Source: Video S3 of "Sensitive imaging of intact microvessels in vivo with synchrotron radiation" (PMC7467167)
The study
The authors develop an X-ray method that analyses how intensity changes over time at each pixel of an image sequence, to separate the signal of contrast agent in vessels from other tissue motion and noise. They test it in live, anaesthetised mice.

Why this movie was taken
It is the raw projection sequence used as input for the analysis, not a processed result. It shows the middle cerebral vessel territory of an adult male ICR mouse. Iodine contrast agent (280 mg I/ml, 180 µl at 133.3 µl/s) is injected through the external carotid into the internal carotid artery. Synchrotron X-rays are set to 33.3 keV, the iodine K edge. Greyscale is transmitted X-ray intensity, so iodine absorbs and looks darker; bone and soft tissue are superimposed in the same single panel. Acquisition was 100 frames/s with 10 ms exposure and a 6.5 µm detector pixel; the file has only 28 frames, so its frame interval and scale are uncertain. No clock or scale bar is printed.

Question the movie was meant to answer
When and where does contrast agent appear in the field, and how does the rest of the tissue behave meanwhile?

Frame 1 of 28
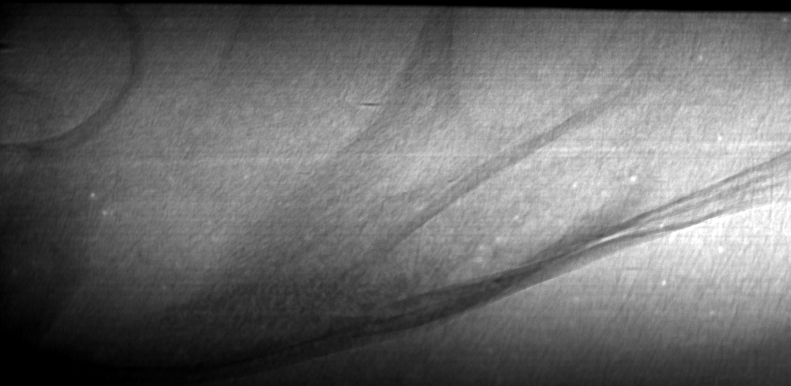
The brain on one side of this anaesthetised mouse is fed by the internal carotid artery, which supplies the middle cerebral artery. That artery branches over the cortex into surface arteries, then penetrating arterioles and capillaries that deliver oxygen and glucose before blood drains into veins. Blood and brain absorb X-rays almost equally, so these vessels are normally hidden in projection. Iodine carried in the plasma absorbs strongly at 33.3 keV, so a vessel should darken only while contrast passes through its lumen. The 180 µl injection lasts about 1.4 s and probably exceeds normal carotid flow several-fold, so contrast should largely replace the blood in these arteries for a short time. The order of filling would then trace the arterial route, while heartbeat and breathing may move the surrounding tissue.

For now the vessels appear to be in their pre-contrast state: no tapering, branching tree stands out from the tissue. The layered dense bands along the lower margin, the oblique bands and the curved arc are most likely skull edges and overlapping soft tissue, with bone calcium doing much of the absorbing. The slender oblique band could be mistaken for a vessel, and one frame cannot exclude that; a fixed structure should keep its density when iodine arrives.

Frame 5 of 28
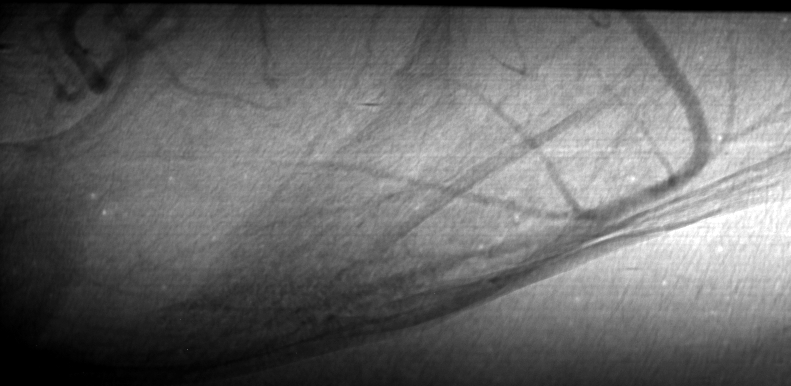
Contrast has entered the arterial tree and is moving from trunk to branches, replacing blood in the lumen. Nothing has filled by frame 2. By frame 3 iodine already runs through a wide trunk that curves toward the skull margin, probably the middle cerebral artery, and into the first stubs of its branches. The trunk then darkens through frame 4 as contrast displaces more of the blood, and its daughter arteries fill progressively farther from their origins, which gives the flow direction. The slower spread into thin branches fits their smaller flow and greater resistance.

A second, tortuous group of arteries near the curved arc appears only in frame 4, first as a wide, bent vessel, so it is probably fed by a longer or separate route. Its densest spots may be segments running along the beam. More fine arteries join by frame 5.

The whole head shifts sideways in frames 4–5, skull edges and trunk together, by up to about a fifth of the trunk's width. Breathing is a likely driver, although a single excursion cannot show that. The oblique band and skull edges still carry no obvious iodine, supporting the reading that they are bone or soft tissue.

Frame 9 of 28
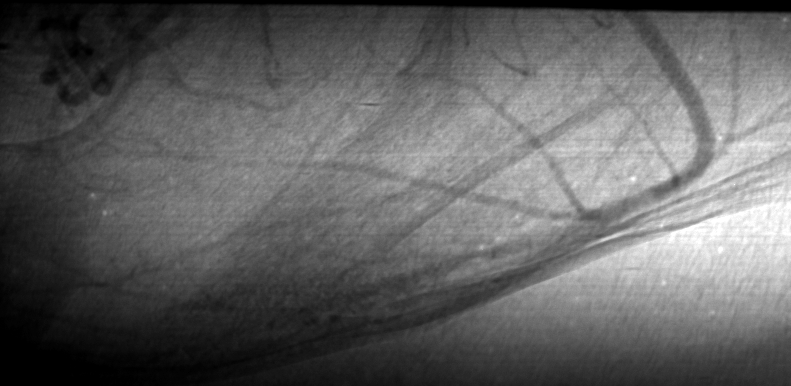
The territory is now in sustained filling, and contrast is reaching the capillary bed. The trunk changes little in density, so contrast arrives about as fast as it leaves, while the front advances into finer branches. From frame 6 the brain between the visible vessels darkens diffusely, transmitting about 8% less by frame 9, while tissue beyond the skull does not change. Vessels too small to resolve are therefore probably filling. The long branch can be followed further toward the curved arc, where thin twigs emerge by frame 7, and another slender vessel with forks sharpens in the far lower territory by frame 9. I see no clear venous phase.

The tortuous group gains loops and dense spots, mostly in frames 6–7, as more of its coils fill. By frame 9 one dense bend begins to pale at its centre, so blood with less iodine may already be entering it.

The head returns from its sideways shift between frames 5 and 7, and the arteries and skull edges move back together. This is movement of the whole head, as breathing would produce, rather than arteries sliding against bone. The trunk does not obviously widen.

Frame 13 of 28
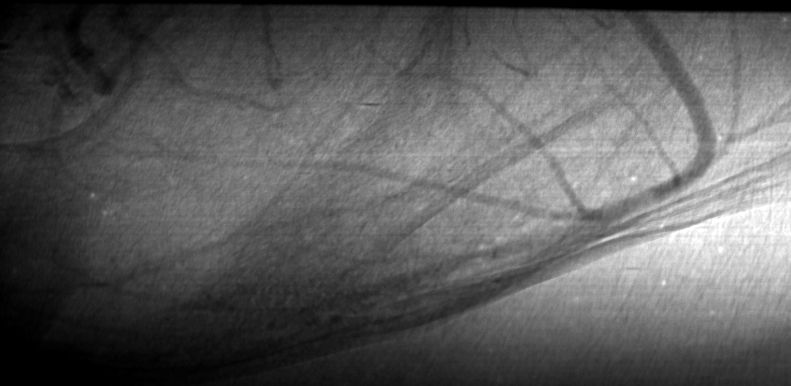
The arterial tree is at a filling plateau while its capillary bed keeps loading. The presumed middle cerebral trunk and its main branches keep nearly the same density from frame 9 to 13, so inflowing contrast still balances what leaves. The diffuse darkening of the brain between them deepens, to about 14% less transmission by frame 13. Washout has not visibly begun in this tree, and no venous network stands out.

The tortuous group near the curved arc behaves differently: its contrast is already being diluted unevenly. One dense coil turns abruptly into a pale ring in frame 10, partly darkens in frame 11 and pales again, while a neighbouring segment darkens in frame 13. The outlines of the coils stay in place, so these reversals are better explained by alternating slugs of iodine-rich and iodine-poor blood than by coils flexing. A pale core inside a darker rim also fits fresh blood streaming down the middle of the lumen. Heartbeat or pump pulsation could drive the alternation.

The head makes a second sideways excursion in frames 10–11 and is back by frame 12, carrying skull and arteries together. A recurring, brief shift strengthens the case for breathing.

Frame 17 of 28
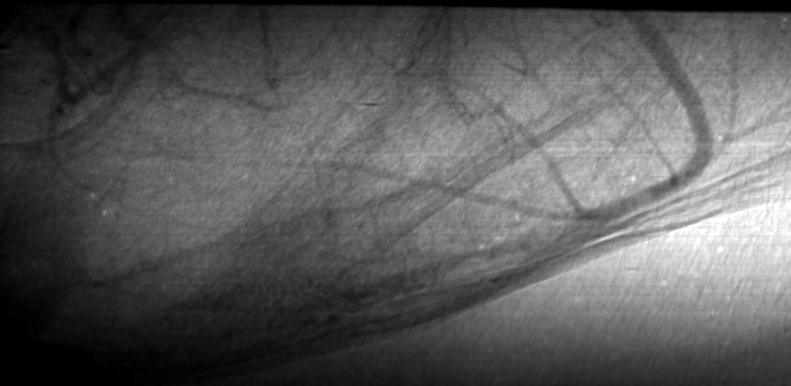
Contrast is leaving the capillary bed for late-filling vessels, probably the first veins, while the arterial trunk stays loaded. From about frames 14–15 a fine, irregular vessel winds down beside the upper end of the steep trunk branch, short twigs appear near the far part of the long branch, and a faint, longer channel becomes traceable across the middle territory by frame 17. The diffuse darkening of the brain levels off by frame 16, at about 16% less transmission, as expected if contrast now leaves the capillaries as fast as it enters. This timing favours early venous filling over slow arterioles or collaterals, although flow direction is not visible.

The presumed middle cerebral trunk remains dense, so supply has not stopped. The far long branch is harder to see, mainly because the brain around it has darkened; its own contrast has hardly fallen.

The tortuous group continues to switch between dense and hollow segments while its outlines hold: the tip of its wide bend is dense in frames 15–16 and pale in 14 and 17. This again suggests passing slugs of dilute and concentrated blood. The head shifts a third time in frames 15–17, skull and arteries together, so the motion recurs about every five to six frames.

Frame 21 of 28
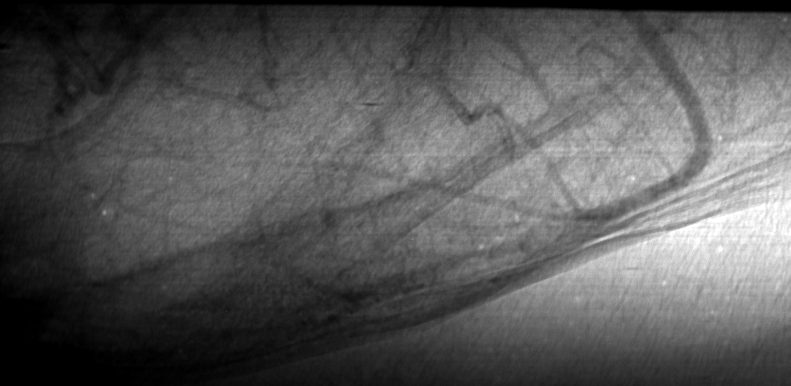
The circulation is now passing contrast from the arteries to later-filling vessels, probably veins, while iodine-poor blood begins to enter the arteries in pulses. The trunk dips in density near its lower end in frame 19 and higher up in frame 20, each time recovering in the next frame. In frame 21 the two side branches near the bend and the long branch lose about a fifth to a third of their contrast, while the trunk is dense. Fresh blood is probably mixing in as the injection tails off. Dilution reaching the branches after the trunk would look like this, although slug velocity cannot be measured at this sampling.

Meanwhile, the zigzag vessel in the middle territory darkens steadily and is dense by frame 21. It meets another darkening vessel at the oblique band, and the faint channel across the middle territory becomes broad. Falling arterial contrast alongside rising late vessels favours venous drainage after capillary transit, although flow direction is not visible.

The upper oblique band also darkens. The late channel overlies it there but leaves the band's line farther down, so a vein probably crosses a bony band. The tortuous group repeats its cycle without moving: its V-shaped bend is dense at frames 18 and 21, and a neighbouring loop at 17 and 20, which suggests a three-frame pulse. The whole head shifts again at frame 21.

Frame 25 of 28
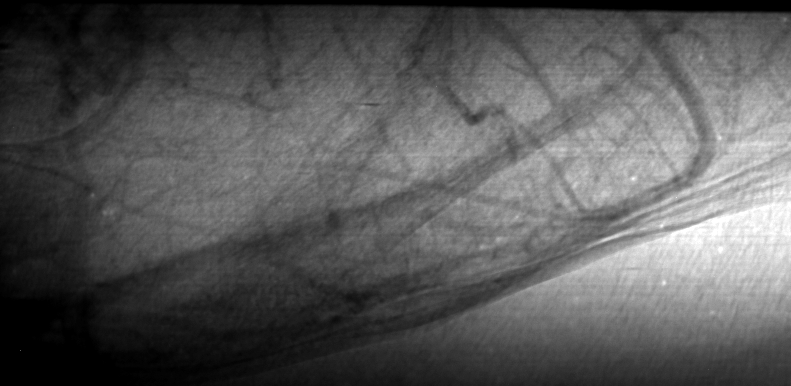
The arterial tree is now washing out in pulses while the venous side keeps filling. The lower part of the presumed middle cerebral trunk pales and looks streaked in frame 22, is dense again in 23 and pales most strongly in 25, between its bend and the branch stub near the skull edge. The higher trunk dips out of step, at frame 23. The streaks are probably iodine-poor blood running beside residual contrast before mixing fully. The lower trunk does not narrow, so dilution explains this better than constriction.

The side branches recover in frames 22–23, dip together in 24 and return in 25. With their dip at frame 21, this gives a three-frame cycle, probably the heartbeat, although pump pulsation or sparse sampling could also set it.

The oblique channel darkens along much of its length into a broad, continuous vessel, and the straight vessel descending onto it also strengthens. The lower part of the channel, with the venous confluence it runs into, darkened before its upper end. This supports a collecting vein fed by several tributaries with different delays. The zigzag vessel stays dense. More fine vessels emerge, including one near the curved arc.

The tortuous group keeps its outline as its V-shaped bend darkens in frame 24 and pales in 25, so changing contents rather than movement explain its fading.

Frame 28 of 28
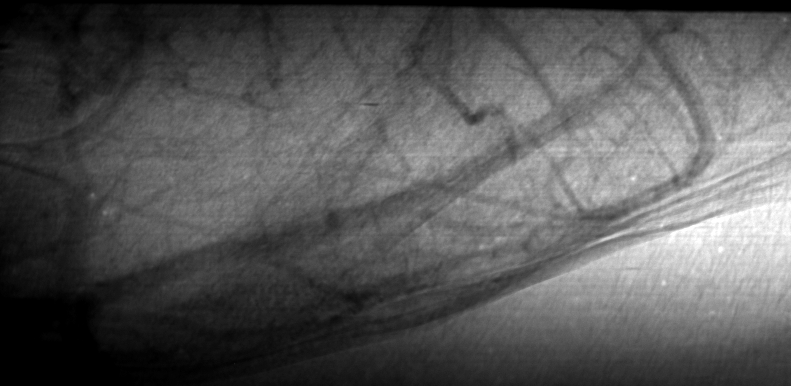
The territory ends in a mixed late phase: iodine-poor blood enters the arteries in pulses while the presumed veins remain loaded. The lower middle cerebral trunk recovers in frame 26, then pales and streaks again along its length by frame 28, as expected if fresh blood and leftover contrast travel side by side. The higher trunk dips in frame 26 instead, and the side branches dip together in 27 and return in 28. These repeats of the earlier three-frame cycle show that the paling at frame 25 was partly a passing slug, superimposed on slow washout. The lower trunk does not clearly narrow.

The zigzag vessel holds its density and the oblique channel still gains slightly, while the confluence at its far end keeps darkening. Venous clearance has not visibly begun. A thin vessel near the curved arc strengthens in frames 27–28.

The steep side branch looks split or bent in frames 26–27, probably because dilute blood fills part of its width, and then largely recovers. The tortuous group regains its dense V-shaped bend in frame 27 and loses it in 28 without changing its outline, which fits pulsatile mixing, perhaps heartbeat-driven. Separately, the head makes another sideways excursion in frames 26–27, skull and vessels together, consistent with breathing.

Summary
The internal carotid artery feeds the middle cerebral artery, whose branches supply brain tissue before blood drains into veins. Iodine displaces blood from the lumen, so darkening traces the route of flow. Times are frame numbers because the frame interval is uncertain.

No vascular tree stood out in frames 1–2. By frame 3 contrast filled the presumed middle cerebral trunk, then spread outward into its branches and, from frame 4, a separate tortuous group. The brain between vessels darkened diffusely from frame 6 to a plateau near frame 16, a probable capillary phase although single capillaries were not resolved. The trunk stayed on a plateau through about frame 18, as inflowing contrast balanced what left. From frames 14–15 a second set of vessels emerged, probably veins: a zigzag vessel was dense by frame 21, and an oblique channel formed a broad collector by frame 25. From frame 19 the arteries washed out in pulses, paling and partly recovering about every three frames, with the presumed veins still loaded at frame 28.

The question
The movie answers this largely. Contrast appears in order: trunk and branch stubs (frame 3), longer branches and the tortuous group (4–9), diffuse brain darkening (6–16), then presumed veins (from 14–15, strong by 21–28). Arterial arrival is clear. The venous reading rests on delay and opposite density changes, because flow direction is unseen. Bone and vessels overlap: the late collector lies over the upper part of an oblique bony band but leaves its line farther down.

Meanwhile the whole head, skull edges and arteries together, shifted sideways and back about every five to six frames (peaks near 5, 10, 16, 21 and 26–27), by up to about a quarter of the trunk's width. The tissue beyond the skull showed no comparable lasting darkening. Breathing is the likely cause, though beam movement cannot be excluded. Elapsed time, pulse rate and complete venous clearance cannot be determined.

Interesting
1. The trunk and its branches wash out in pulses. The lower trunk is palest and streaked in frames 19, 22, 25 and 28, and the branches in 21, 24 and 27; presumed veins and bone lack this rhythm. Each heartbeat may push iodine-poor blood, perhaps from the circle of Willis, beside the residual contrast as injection pressure falls. Confidence is high for repeated paling and moderate for heartbeat, because sparse sampling can disguise a faster pulse and the pump may pulsate. The rhythm is about 1.8 times as fast as the head motion; under ketamine/xylazine, mouse heart rate is about 1.5 times breathing rate [PMC10911610], but the anaesthetic here is not stated. Test with ECG and respiratory recording.

2. Presumed veins fill while the arterial trunk remains loaded, and the collector's lower part darkens before its upper end. Tributaries from different territories probably have different transit times. Confidence in overlap is high, but moderate for venous identity. Fast injection may also shorten transit. Test with a shorter bolus and direction-sensitive Doppler or two-photon imaging.

3. The tortuous group appears to change shape, but its coils hold their outlines while their contents alternate between dense and pale, including the V-shaped bend (frames 18, 21, 24 and 27). It also starts to lose contrast by frames 9–10, long before the trunk. It may have a separate inflow that mixes earlier with fresh blood; in rats the pterygopalatine branch supplies the ophthalmic artery outside the brain's own tree [PMC6691378], but the identity of these coils is a guess. Confidence is high for changing contents and low for route. Test with biplane imaging and temporary occlusion of that branch.

